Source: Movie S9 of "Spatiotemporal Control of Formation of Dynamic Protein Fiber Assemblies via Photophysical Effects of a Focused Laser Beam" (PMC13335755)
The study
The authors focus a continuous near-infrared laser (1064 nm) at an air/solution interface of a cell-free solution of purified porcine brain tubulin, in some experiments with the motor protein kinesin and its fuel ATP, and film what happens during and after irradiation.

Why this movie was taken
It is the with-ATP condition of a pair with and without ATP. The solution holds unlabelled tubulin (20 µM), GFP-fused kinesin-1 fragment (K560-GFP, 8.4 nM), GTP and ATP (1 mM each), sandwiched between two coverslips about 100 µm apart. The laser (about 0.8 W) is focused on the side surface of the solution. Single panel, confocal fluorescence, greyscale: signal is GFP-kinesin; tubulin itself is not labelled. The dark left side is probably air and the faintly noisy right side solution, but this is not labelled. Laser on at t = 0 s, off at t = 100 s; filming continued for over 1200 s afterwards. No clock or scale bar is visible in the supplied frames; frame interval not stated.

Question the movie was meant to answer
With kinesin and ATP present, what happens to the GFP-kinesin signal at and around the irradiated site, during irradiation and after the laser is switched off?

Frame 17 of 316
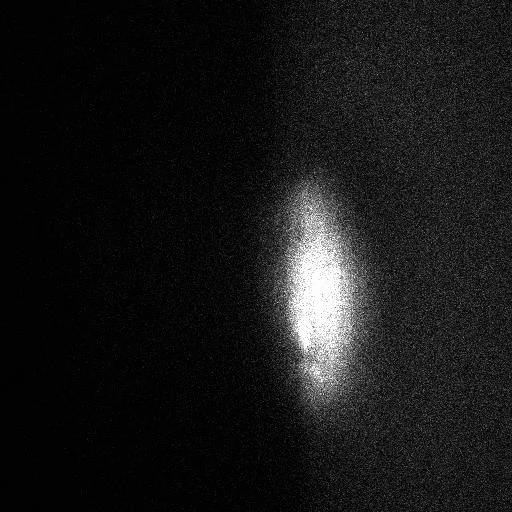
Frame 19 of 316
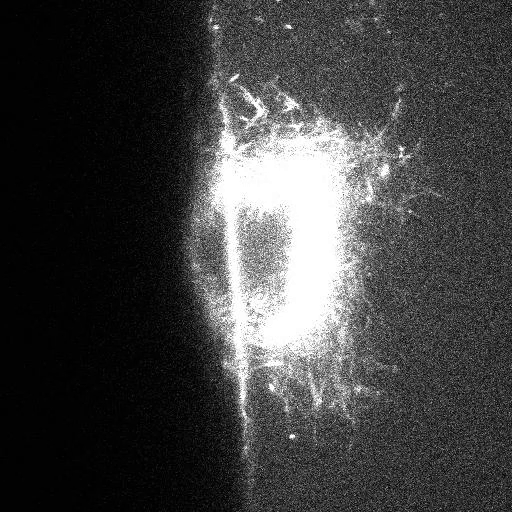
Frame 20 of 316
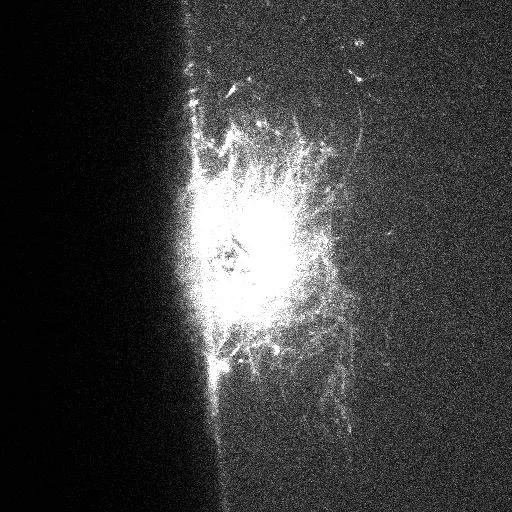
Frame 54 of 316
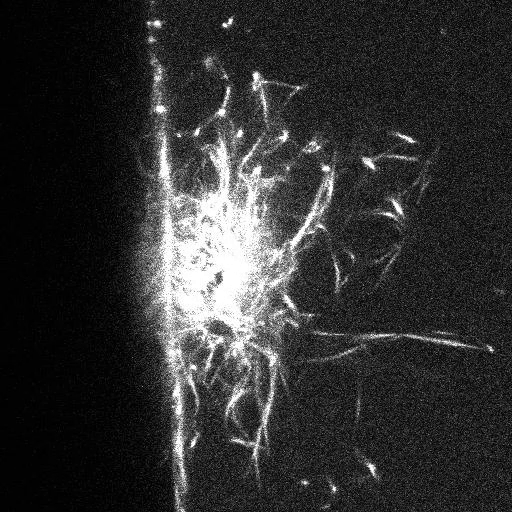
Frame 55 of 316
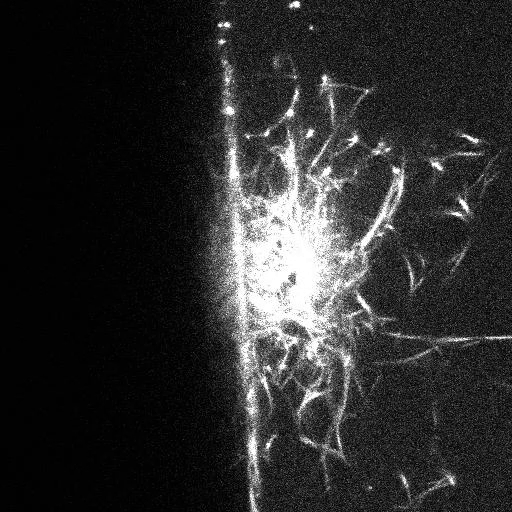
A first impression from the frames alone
Bright caps lie at many outward-facing bundle tips, a possible readout of plus-end-out polarity. Seen: in frames 29 to 54 several bundles have their brightest spot at the end away from the core, including the upper fringe, the large arm and the long outlying bundle. Established: kinesin-1 walks toward microtubule plus ends. Inference: if motors pile up at their destination, bundles point plus-end-out and the deposit is a polar aster grown or sorted from a tubulin-rich centre. Caps could instead be tips bent along the optical axis, overlaps or aggregates.

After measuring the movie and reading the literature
Bright bundle tips do not show microtubule polarity
Bright spots do sit at some outward ends of the kinesin-coated bundles (26 of 45 single-ended spots counted), but most bundles are brightest mid-length, and outward spots are about as common without the motor's fuel (43 of 59), so they cannot be read as microtubule direction.

First, what is missing: no polarity marker, tubulin label or z-stack exists for this sample, so neither plus-end orientation nor the cause of the spots is tested directly. There is one movie per condition, and repeated frames are not independent.

The proposal is attractive because kinesin-1 walks to plus ends: motors collecting at outward tips would reveal a plus-end-out aster. Bright spots are present at some outward ends in the first minutes after laser off. They are not typical: of 78 roughly radial segments in frames 29-54, 56 peak in the middle 60% and 16 in the outer fifth; with the distal end free, distal beats proximal in 27 of 53.

Of 234 compact spots, 180 have two or more arms, meaning crossings, mid-bundle maxima or clutter. Of 45 at a single arm's end, 26 face outward, 3 inward and 16 sideways. The test recovers bright planted inward caps (35 of 40, none reversed), so inward caps look genuinely rare. But the no-ATP partner gives 43 outward, 7 inward and 9 sideways. An outward excess that does not need added ATP is not a readout of walking. Residual walking on GTP is not excluded, though that aggregate is nearly static.

The cause is less certain. Bundles rooted in the core show mainly outer ends, and two followed tips behave as tilted bundles would: the arm cap turns from a near-round spot into a rod of similar area, crosswise to and separated from the arm, and the long bundle gains its end spike only as the end hooks up. Bundles do lie at many depths. Yet segments with both ends free are also often brighter outside (39 of 59 with ATP in frames 60-148, 28 of 42 without), so rooting alone does not explain the bias.

Other results favour the first reader: early outward spots stand out more over their arm with ATP (2.05 vs 1.49), and a strict threshold gave 10/0/4 vs 3/3/1. Few spots, clipped peaks and unequal gains keep these from deciding.

In print, a kinesin-1 construct stays at ends 0.46 s or less, and tip-accumulating kinesin-4 puts plus ends at the centre, not outside. The source passages and Figure 4 report radial alignment and kinesin-coated bundles, not caps or polarity. The spots are partly confirmed; the polarity reading is not supported.

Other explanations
(a) Kinesin piling up at outward plus ends (about 0.1 as the main cause). For: kinesin-1 is plus-end directed (established); 26 distal vs 3 proximal spots in frames 29-54; higher early spot/arm ratio with ATP; strict-threshold 10/0/4 vs 3/3/1; free segments brighter distally. Against: 43 distal vs 7 proximal without ATP; 56/78 segments peak mid-length; more proximal spots later (16 distal, 8 proximal); a related kinesin-1 construct stays at ends <=0.46 s. Caveat: the no-ATP solution probably also holds GTP, which kinesin-1 can use weakly (established knowledge), so absence of all walking there is not proved; its aggregate is nearly static.
(b) Locally thicker bundle ends or tubulin density (about 0.2). Tubulin is unlabelled, so it cannot be separated from (a) or from overlap.
(c) Aggregates of denatured protein or GFP-kinesin (about 0.1). For: 9/234 armless spots; amorphous material in TEM per the text. Against: the arm cap becoming a rod.
(d) Noise or compression: rejected for the followed spots, which persist over many frames.
(e) Field jump at frames 54 to 55: outside the window.

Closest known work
Nearest opened: PMC9835929, asters of microtubules with tip-accumulating kinesin-4. Same: motors concentrated at microtubule ends in reconstituted radial structures. Differs: kinesin-4, with motor-rich plus ends joined at the centre or layer and minus ends outward, the reverse of the proposal; it says kinesin-1 clusters mainly slide filaments, with asters suggesting only a small degree of end binding.
PMC6899999 (opened): kinesin-1 construct rkin430, end residence <=0.46 s, over four-fold shorter than MCAK. Single-molecule assay, not bundles or K560.
Search listing only, not opened: PMC6200392 (PRC1/Kif4A end-tags), PMC10014072 (motor processivity and aster structure), PMC6139881 (kinesin-1 crowding).
Left as new: nothing established; only an untested hint of early ATP-enhanced tip prominence.

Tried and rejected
First runs of the profile and spot scripts gave no output and were rewritten. At K=15, a check gave distal/proximal/tangential of 25/0/15 with ATP and 31/4/4 without in frames 29-54. At K=30 it gave 10/0/4 vs 3/3/1, against my reading, and 21/5/2 in later no-ATP frames; thresholds scale with movies of different gain and counts are tiny, so this is reported but not relied on. Arm-cap tracking past frame 55 was discarded (field jump, tracker changes object), and the tracker lost the long-bundle spot after frame 50. No calls remained for a blind score, planted caps in the no-ATP movie, a count in S7, or a background-gradient test of the free segments.

